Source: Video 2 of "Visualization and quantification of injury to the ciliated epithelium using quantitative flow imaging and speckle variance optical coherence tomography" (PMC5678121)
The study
The authors use optical coherence tomography (OCT) to examine injury to ciliated epithelia, in the skin of Xenopus tropicalis embryos and in mouse trachea explants, by tracking tracer particles in the fluid and by imaging beating cilia.

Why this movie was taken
It is the post-injury recording of a before/after pair. An anaesthetised embryo (NF stage 33-36, in 1/9x Modified Ringer) received a superficial scalpel injury of about 0.4 mm x 0.4 mm to its skin and was imaged immediately afterwards. The single greyscale panel is an OCT cross-section; brightness is the OCT signal, with no fluorescent marker. The embryo lies in the lower part of the frame with fluid above it. Polystyrene microspheres (10 µm) in the fluid are the flow tracers and appear as bright spots; individual cilia are not resolved. The movie has 100 frames; the frame interval is not stated and no clock is printed. Scale bar 1 mm. The injury site is not labelled in the frames.

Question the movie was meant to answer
How do tracer particles move along and above the embryo surface after a local skin injury, and does their movement differ from place to place?

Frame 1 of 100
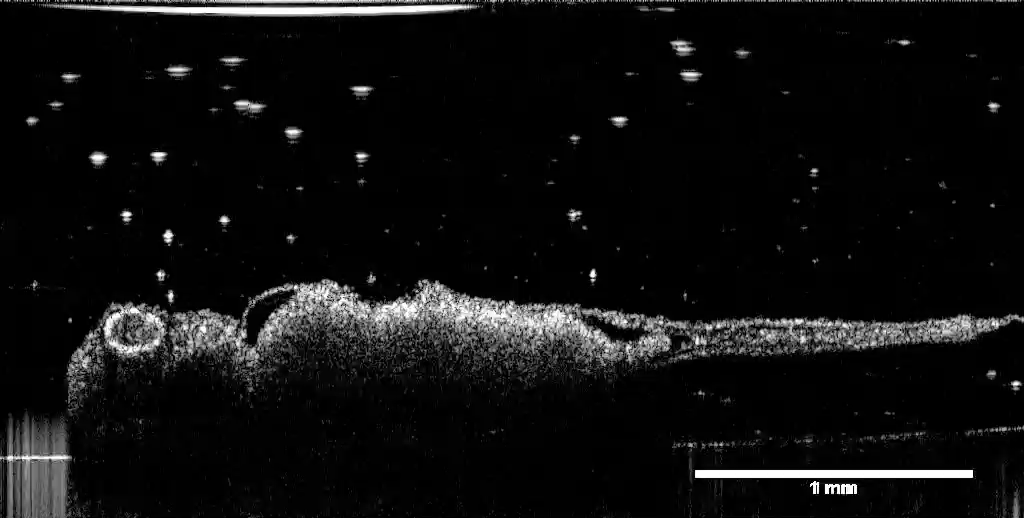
The skin of this Xenopus embryo works as a fluid pump. At these stages, multiciliated cells lie scattered among mucus-secreting and other epidermal cells. From other work, their cilia beat with a shared polarity, driving water over the body from head to tail; the flow of a single ciliary bundle fades quickly with distance, and distant cells add up to the current higher above the skin [PMC7616087]. Sustained surface flow therefore depends on many cells acting together. A scalpel wound should remove or damage some of these units, and the tracer beads test whether transport then slows, detours or recirculates locally while intact skin keeps pumping.

The embryo is cut lengthwise here: the ring-shaped eye marks the head, the thick, strongly scattering trunk is probably yolk-rich, and the thin tail extends behind it. Behind the head, a thin tissue layer arches over a fluid-filled space, whose identity is uncertain. The trunk surface dips between two raised, rough shoulders roughly 0.4 mm apart. In the paired pre-injury recording the trunk is smooth here, and in the authors' post-injury ciliary-motion rendering a patch at about this position lacks the bright cell-by-cell texture, so the dip is very probably the wound, and the shoulders probably lie in damaged skin too. Beads are suspended above the body, with a few near the skin behind the eye and over the dip. One frame cannot reveal ciliary activity or flow direction; the sideways broadening of the upper beads is probably defocus, not motion.

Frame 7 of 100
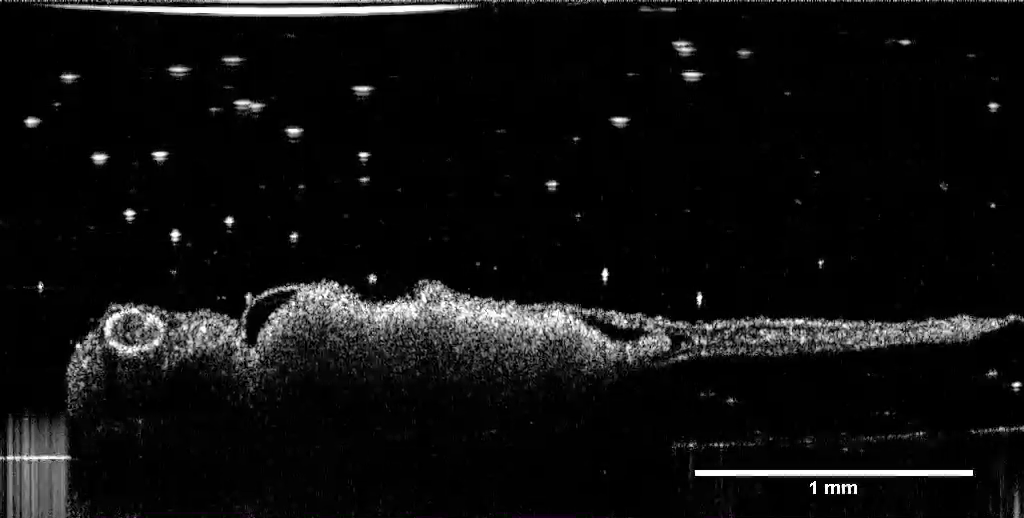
The skin is still pumping, and it is doing so from head to tail, which matches the polarity known from other work. Movement is fastest near the surface: a bead above the rear trunk travels roughly 45 µm tailward and one close to the tail base roughly 55 µm. Beads above the head move less the higher they lie, and the uppermost barely shift. That gradient fits cilia dragging fluid along at the skin, with viscosity passing the motion upward; a bulk current would carry all depths alike. The embryo itself stays still, so swimming is not the cause.

The exception is the bead above the trunk dip, which hardly moves although it lies about as near the skin as the fast rear-trunk bead. Lost or impaired multiciliated cells there could explain this, strengthening the case for the dip as the wound. However, shelter between the shoulders, tethering by mucus or sideways flow could also hold it back, and it is only one bead. Some beads behind the eye fade, probably by leaving the imaging plane.

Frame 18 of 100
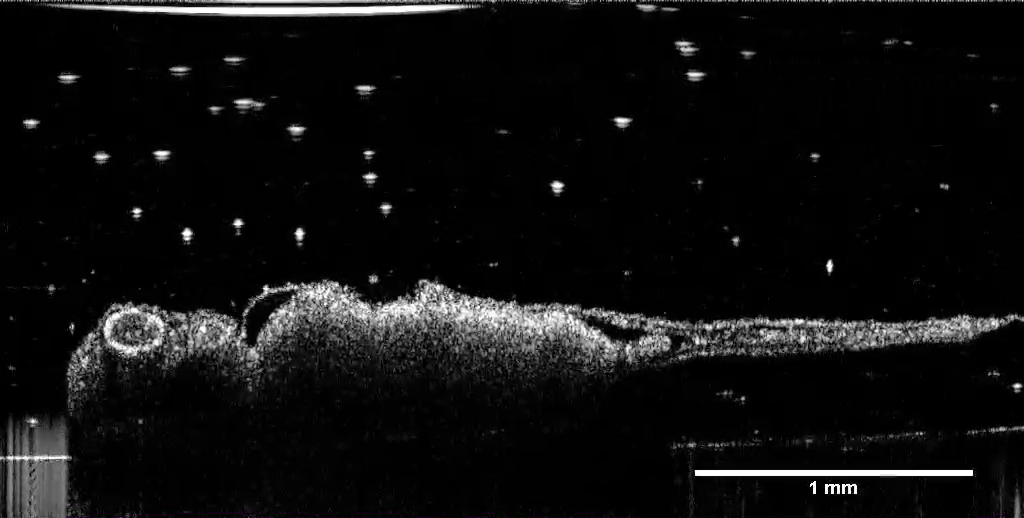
The skin keeps up a steady head-to-tail current, but over the trunk dip the usual speed profile seems to be reversed. The rear-trunk bead travels about another 80 µm tailward, nearly the same rate per frame as before, while fading as if leaving the plane. Beads also flash briefly along the skin about 0.15 mm and more behind the rear shoulder's crest, each stepping about 9-12 µm per frame, so ciliary drive there is brisk.

Over the dip, beads some 0.3-0.4 mm above the skin creep tailward by about 2 µm per frame, yet the particle closest to the skin shifts only about 5 µm in all eleven frames. Ciliary drive should make the lowest fluid fastest, so these upper beads are probably carried by flow from neighbouring skin, passing over a patch that pumps poorly. A bead above the front shoulder also moves less (about 20 µm) than one behind the eye (about 40 µm), although it is closer to skin, and it rises about 10 µm, as if water slowing ahead of the dip were pushed upward.

Its long stay in the plane makes sideways flow less likely for the dip particle. It could still be held by mucus or wound debris, in which case it says nothing about the local cilia.

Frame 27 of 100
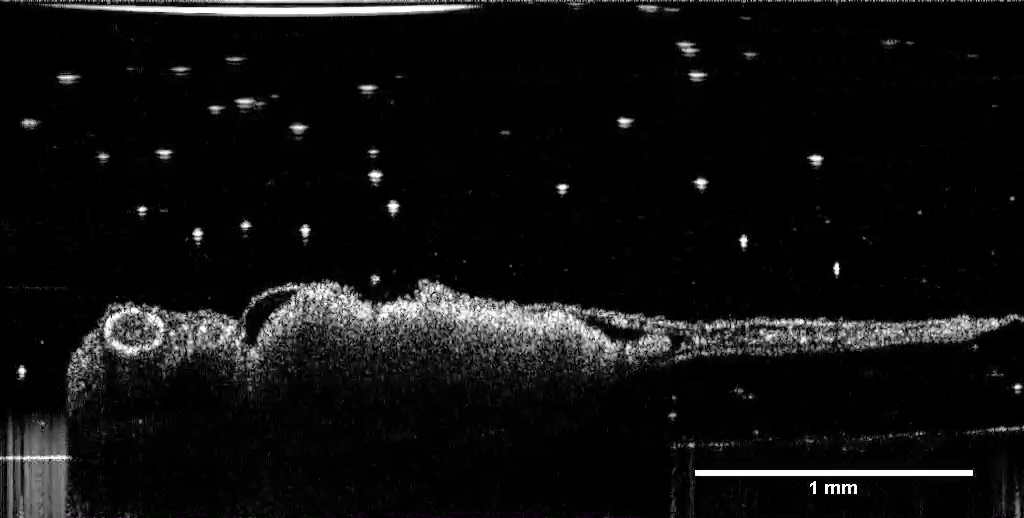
The embryo's skin keeps pumping tailward, and it now also appears to draw fluid in at the front: a bead just ahead of the head brightens and moves about 35-40 µm toward it. That is what a surface pump needs, since water carried back along the body has to be replaced.

The current still weakens as it nears the suspected wound. A bead behind the eye advances about 40 µm, the next about 25 µm, and one above the front shoulder about 20 µm while rising about 10 µm. Slowed water has to go somewhere, so some probably rises over the shoulder or escapes sideways. This could reflect weak ciliary drive ahead, but the bulging trunk alone could deflect the flow.

Over the dip, the lowest particle creeps about 5 µm tailward. A second, much fainter particle about 100 µm above the floor advances roughly 12 µm, while beads higher up travel about 20-25 µm. Two separate particles are thus slow near the floor and speed rises with height, which points to a layer of fluid that is barely driven from below and makes sticking of one particle a less complete explanation; shelter between the shoulders still fits. Past the trunk, beads above the tail continue backward by 25-30 µm, so transport resumes downstream.

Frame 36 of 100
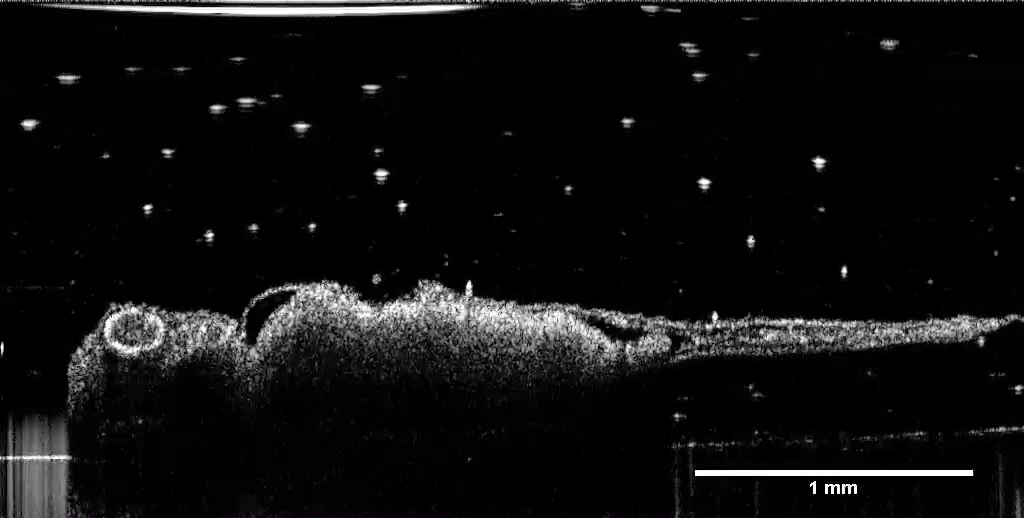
The skin behind the suspected wound is clearly pumping, so loss of transport looks local. A bright bead skimming the skin about 0.15 mm behind the rear shoulder's crest advances about 25 µm in the last three frames. An earlier one slightly farther back covers roughly 20 µm in two, and one on the tail base shows a similar step. These rates, near 10 µm per frame, are about double that of the fastest bead above the region behind the eye, as expected if cilia drive the fluid right at the surface. Drive does not seem to return at the crest itself: just behind it, a faint tracer 70-100 µm above the skin makes only about 5 µm per frame.

Over the dip, by contrast, the lowest particle creeps about 4 µm in nine frames and the faint one about 100 µm above the floor about 12 µm, while beads well above travel about 20-30 µm. Speed that falls toward the floor is the opposite of the profile over pumping skin, though shelter by the shoulders still can't be excluded.

Upstream, the bead above the front shoulder moves about 25 µm tailward and rises about 15 µm, fading as it goes, so fluid is probably lifted over the bulge and perhaps sideways. The bead ahead of the head kept approaching before fading, consistent with continued inflow.

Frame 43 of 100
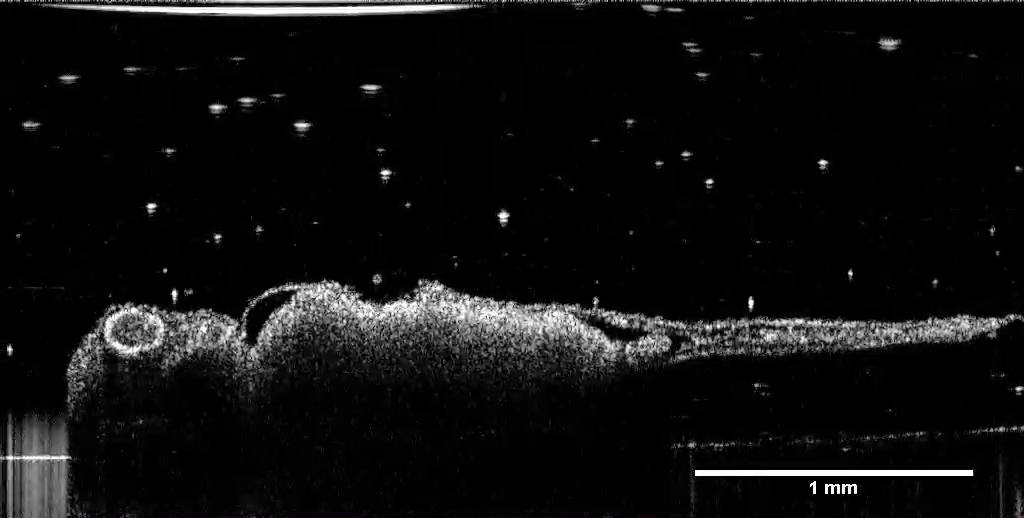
The skin behind the suspected wound keeps driving a thin, fast layer of fluid: new tracers skimming the rear trunk and the tail base move tailward at roughly 8-11 µm per frame, much as their predecessors did. About 0.3 mm above the rear trunk, a bead covers only 15-20 µm over all seven frames, so speed falls about fourfold away from the cilia. That bead also brightens from barely visible, so the current probably has a sideways component too.

The embryo still draws in fluid in front, where a low bead approaches the head by about 25 µm. Behind the eye, one bead advances about 30 µm, but the bead nearest the front shoulder moves only about 10 µm, again rising by about as much and fading.

The lowest particle over the dip creeps another 4 µm. It is rounder than the tracers near the skin and about half as wide again, so it may be debris or a shed cell from the wound instead of a bead. The fainter particle beside it, about 100 µm above the floor, makes roughly 1-2 µm per frame, still several times slower than tracers at that height over the head or rear trunk. The evidence for weak flow near the floor therefore does not rest on the larger particle alone.

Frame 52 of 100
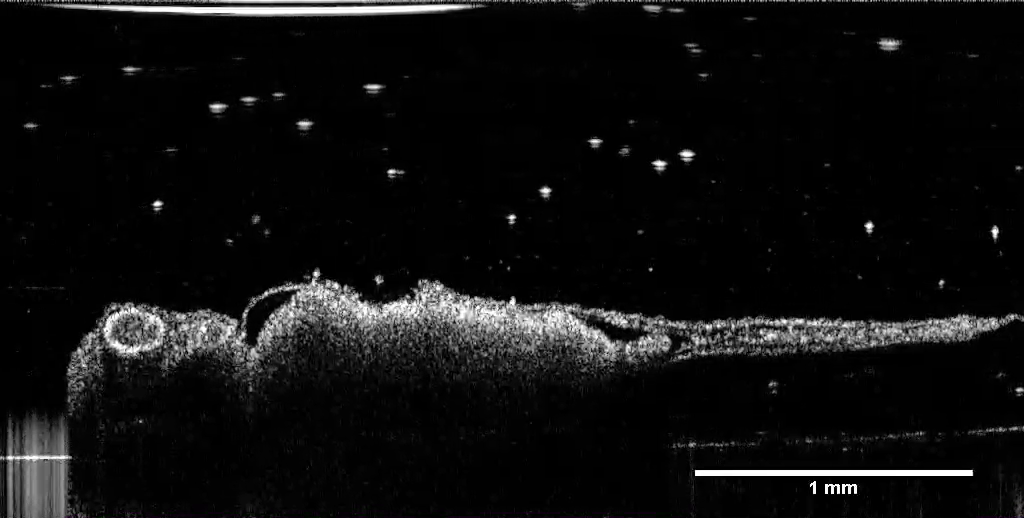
The head skin is pumping about as strongly as the rear trunk. A tracer skimming the skin behind the eye moves roughly 50 µm tailward in six frames before fading, near 9 µm per frame, while beads more than 0.2 mm above it manage 3-5. A tracer then appears on the crest of the front shoulder and seems to step tailward, so surface flow may still reach the edge of the suspected wound. Over the groove behind the head, two beads advance about 30 and 45 µm while sinking 10-15 µm, so fluid follows the body downward there, and lifting is restricted to the shoulder farther back.

Successive tracers still pass behind the rear shoulder at about 11 µm per frame, yet the particle in the dip creeps only about 5 µm in nine frames. The fainter particle, about 100 µm above the floor, nears the rear shoulder and fades. No tracer has been seen skimming the dip itself, although they have repeatedly skimmed the head, rear trunk and tail base. Any lost drive is probably confined to the dip and its edges.

Below the tail, a particle also drifts about 45 µm tailward, so the current extends beneath it.

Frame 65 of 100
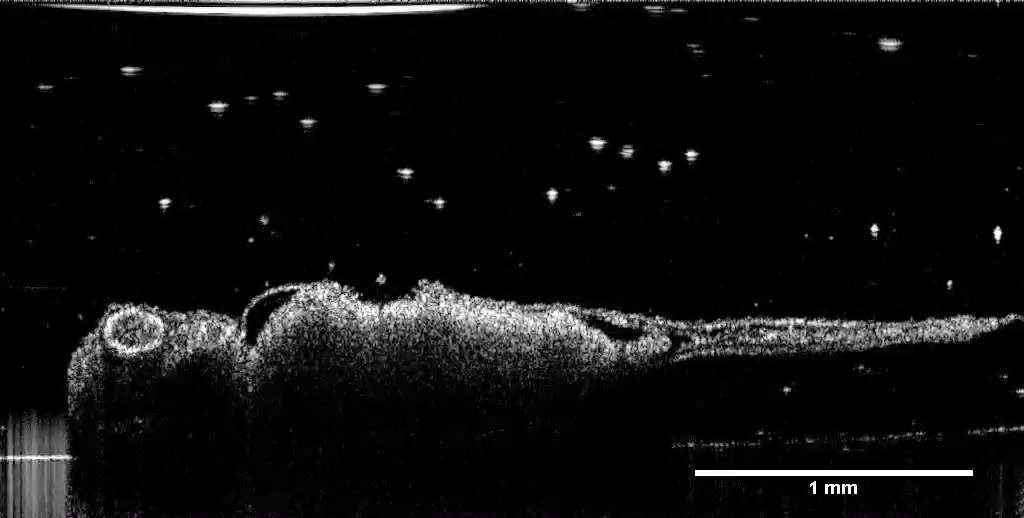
Surface flow seems to slow and leave the skin at the front edge of the suspected wound. The tracer on the front shoulder's crest covers about 55 µm in 13 frames, near 4 µm per frame, and climbs about 30 µm while fading. Tracers low over the tail base still make 9-11 µm per frame. Where ciliary drive weakens, water arriving from pumping skin must move upward or sideways. Lost cilia ahead probably contribute, but the dip's shape could also lift the flow, and the bead slows partly because it climbs out of the fastest layer.

Well above the dip, beads continue tailward at about 2 µm per frame, while the suspected debris creeps about 8 µm in all. Farther back, beads above the rear trunk sink about 10 µm as they advance. Beads above the dip hardly sink over the same frames, so settling alone does not explain it, and fluid probably returns toward working skin there. No tracer has yet been seen close to the dip's floor.

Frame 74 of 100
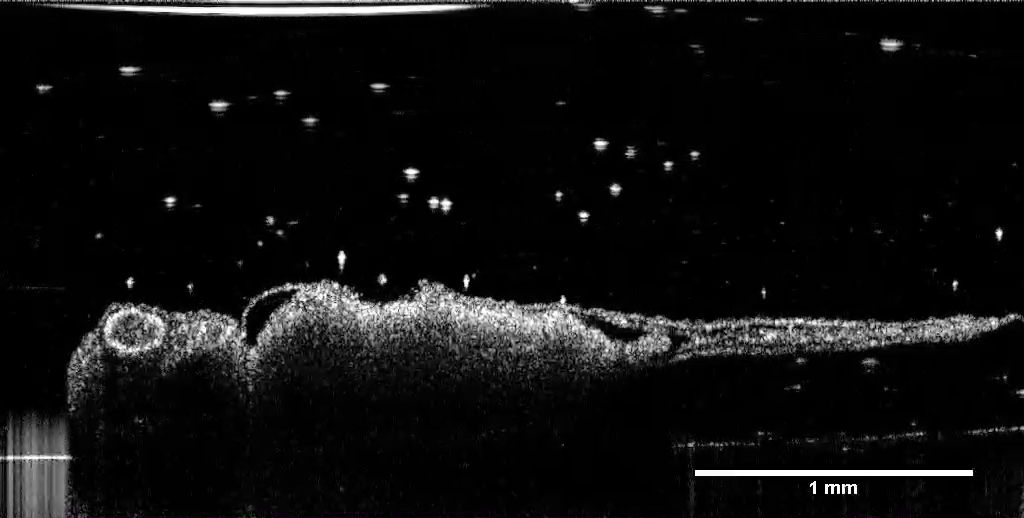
The skin's drive seems to recover over some distance behind the suspected wound rather than all at once. Two tracers that appear just behind the rear shoulder, about 40-60 µm above the skin, move tailward at about 5-7 µm per frame, whereas one almost touching the skin farther along the rear trunk steps about 11 µm. Their different heights and the shoulder's shelter could also explain part of the gap.

At the front shoulder, the tracer gains another 35-40 µm over nine frames, near 4 µm per frame, while rising nearly 30 µm. A tracer above the eye, at a similar height over the skin, makes about 7, so height alone probably doesn't explain the slowing there. Having brightened strongly, the shoulder tracer now makes the lifting more convincing, and some flow probably crosses the plane.

Well above the dip, beads keep creeping tailward at 2-3 µm per frame, and the suspected debris creeps about 6 µm. Near the tail tip, a tracer about 110 µm above the skin also makes only about 2, so slow transport at that height isn't unique to the wound.

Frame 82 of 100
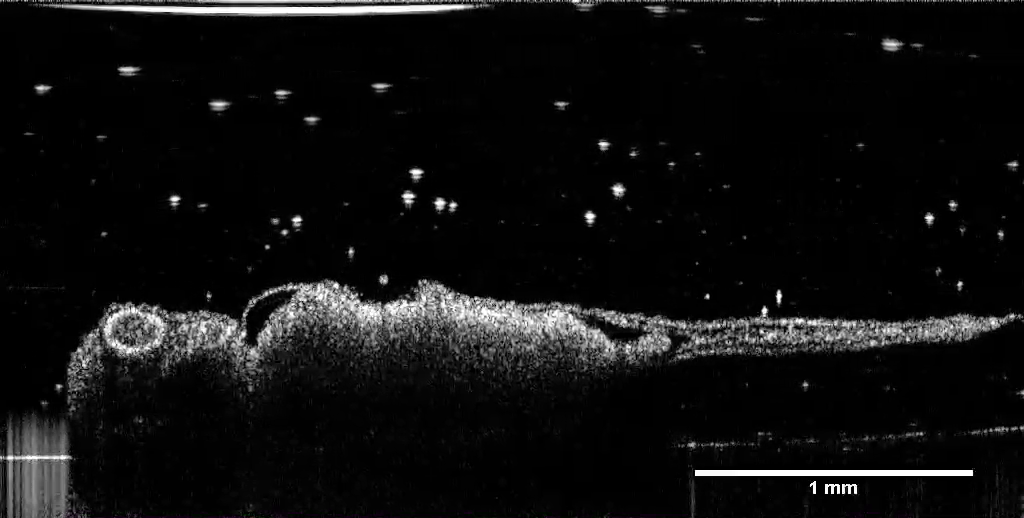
The surface current seems to part from the skin as it enters the suspected wound, while over intact head skin it stays close. The shoulder tracer again moves about 35 µm tailward in eight frames and rises about 20-25 µm, even though the trunk falls away beneath it, so its gap from the tissue roughly widens from 90 to 130 µm. Behind the eye, another tracer makes about 70 µm while sinking about 30 µm toward the groove behind the head. Working cilia probably draw fluid down there, whereas the dip seems unable to. Its edge shape could still throw flow outward without any ciliary loss.

Neither the slowness nor the climb is decisive by itself. A bead similarly high over the groove also makes only about 4 µm per frame, and in the paired pre-injury recording tracers within 0.1 mm of the intact trunk climb away from it too. Those climb at a shallower angle and make about 9-10 µm per frame (if the two recordings share a frame interval), so it is slow flow combined with a steep climb that suggests weak drive here.

Over the tail, a low tracer makes about 7 µm per frame, so downstream skin keeps pumping. Beads high over the dip still creep at 2-3, and the suspected debris moves only about 4 µm.

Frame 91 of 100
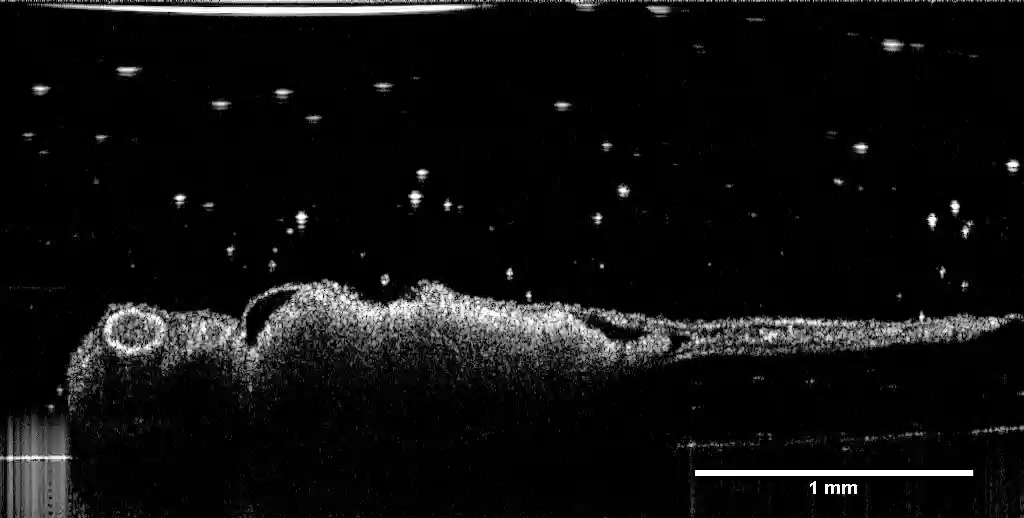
The tail's skin is pumping right out toward its tip, in a very thin layer. A tracer almost touching the skin there moves about 30 µm tailward in the last four frames, near 8 µm per frame. One about 90 µm higher makes 3-4, and others more than 100 µm up make only 2. The slow beads seen here are therefore slow because they ride above the ciliary layer, not because the tail pumps poorly.

That steep gradient also matters at the suspected wound. A tracer about 0.3 mm behind the rear shoulder, and 100 µm above the skin, makes about 5 µm per frame. This is no slower than tail tracers at similar heights, so drive has probably recovered by that point.

The shoulder tracer climbs a little more, then fades almost to nothing by frame 88. A faint spot that appears two frames later over the dip lies about 20 µm lower than the tracer's last position, so it is probably a second particle, and the climb need not have ended. The suspected debris creeps about 4 µm, and the dip's floor remains untested.

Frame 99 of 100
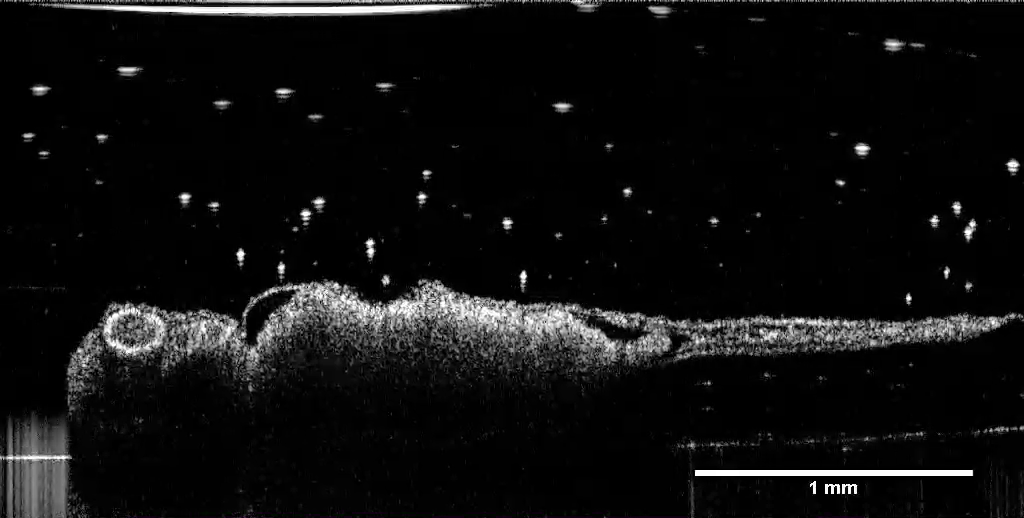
Over the suspected wound, the current barely quickens toward the tissue, unlike over the pumping skin behind it. A tracer about 160-175 µm above the dip's floor brightens and moves nearly 30 µm tailward in eight frames, between 3 and 4 µm per frame. Beads about twice as high make 3. Behind the rear shoulder, a tracer about 100 µm above the skin makes about 6 µm per frame and sinks about 15 µm, while one near 270 µm makes about 3. The nearly flat profile suggests that the dip adds little drive and that neighbouring cilia carry water across it, though deflection off the front shoulder could produce the same pattern.

A second spot brightens just above that tracer, at the height and place expected if the earlier shoulder tracer had kept drifting and climbing. Both now rise about 10 µm, so flow is still being lifted over the dip, but less steeply than at the shoulder. Downward flow toward skin is still seen over the groove behind the head, where a tracer sinks about 15-20 µm.

The suspected debris creeps about 4 µm, roughly seven times slower than the tracers above it, and no tracer has reached the floor. Reduced local pumping therefore fits best, but lost cilia remain an inference.

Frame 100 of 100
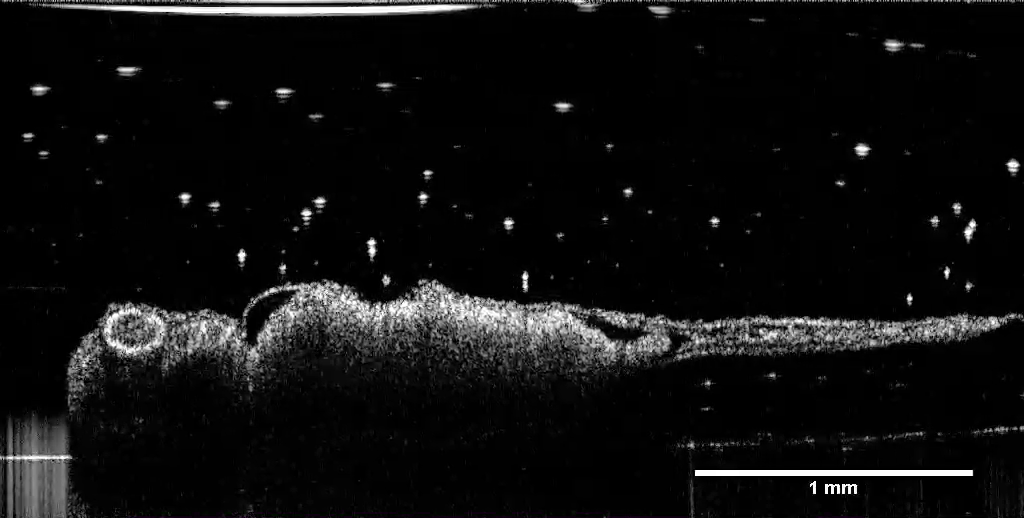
The skin's pumping pattern has not visibly changed over this single frame. The tracer just behind the rear shoulder steps about 7 µm tailward and the pair above the suspected wound about 5-6 µm, too close to the measurement limit to revise the profile described last time. The suspected debris shows no measurable step.

Across the movie, the embryo keeps moving water from head to tail, with thin, fast layers over the head, rear trunk and tail. No tracer ever skims the dip, and the two particles seen within about 100 µm of its floor were the slowest near any trunk or head skin. Any defect is therefore local, as expected if intact neighbours carry water across a gap in the pump. The dip's outline also looks the same as at the start, so no wound closure is evident.

The paired pre-injury recording supports a change caused by the wound: there the trunk is smooth, tracers skim it along its length, and those within about 0.1 mm make 8-10 µm per frame (if the frame interval is the same). The scalpel altered both the surface shape and, probably, the cilia, so lost drive and shelter remain mixed. Separating these would need free tracers near the dip's floor or direct detection of ciliary beating in the same plane.

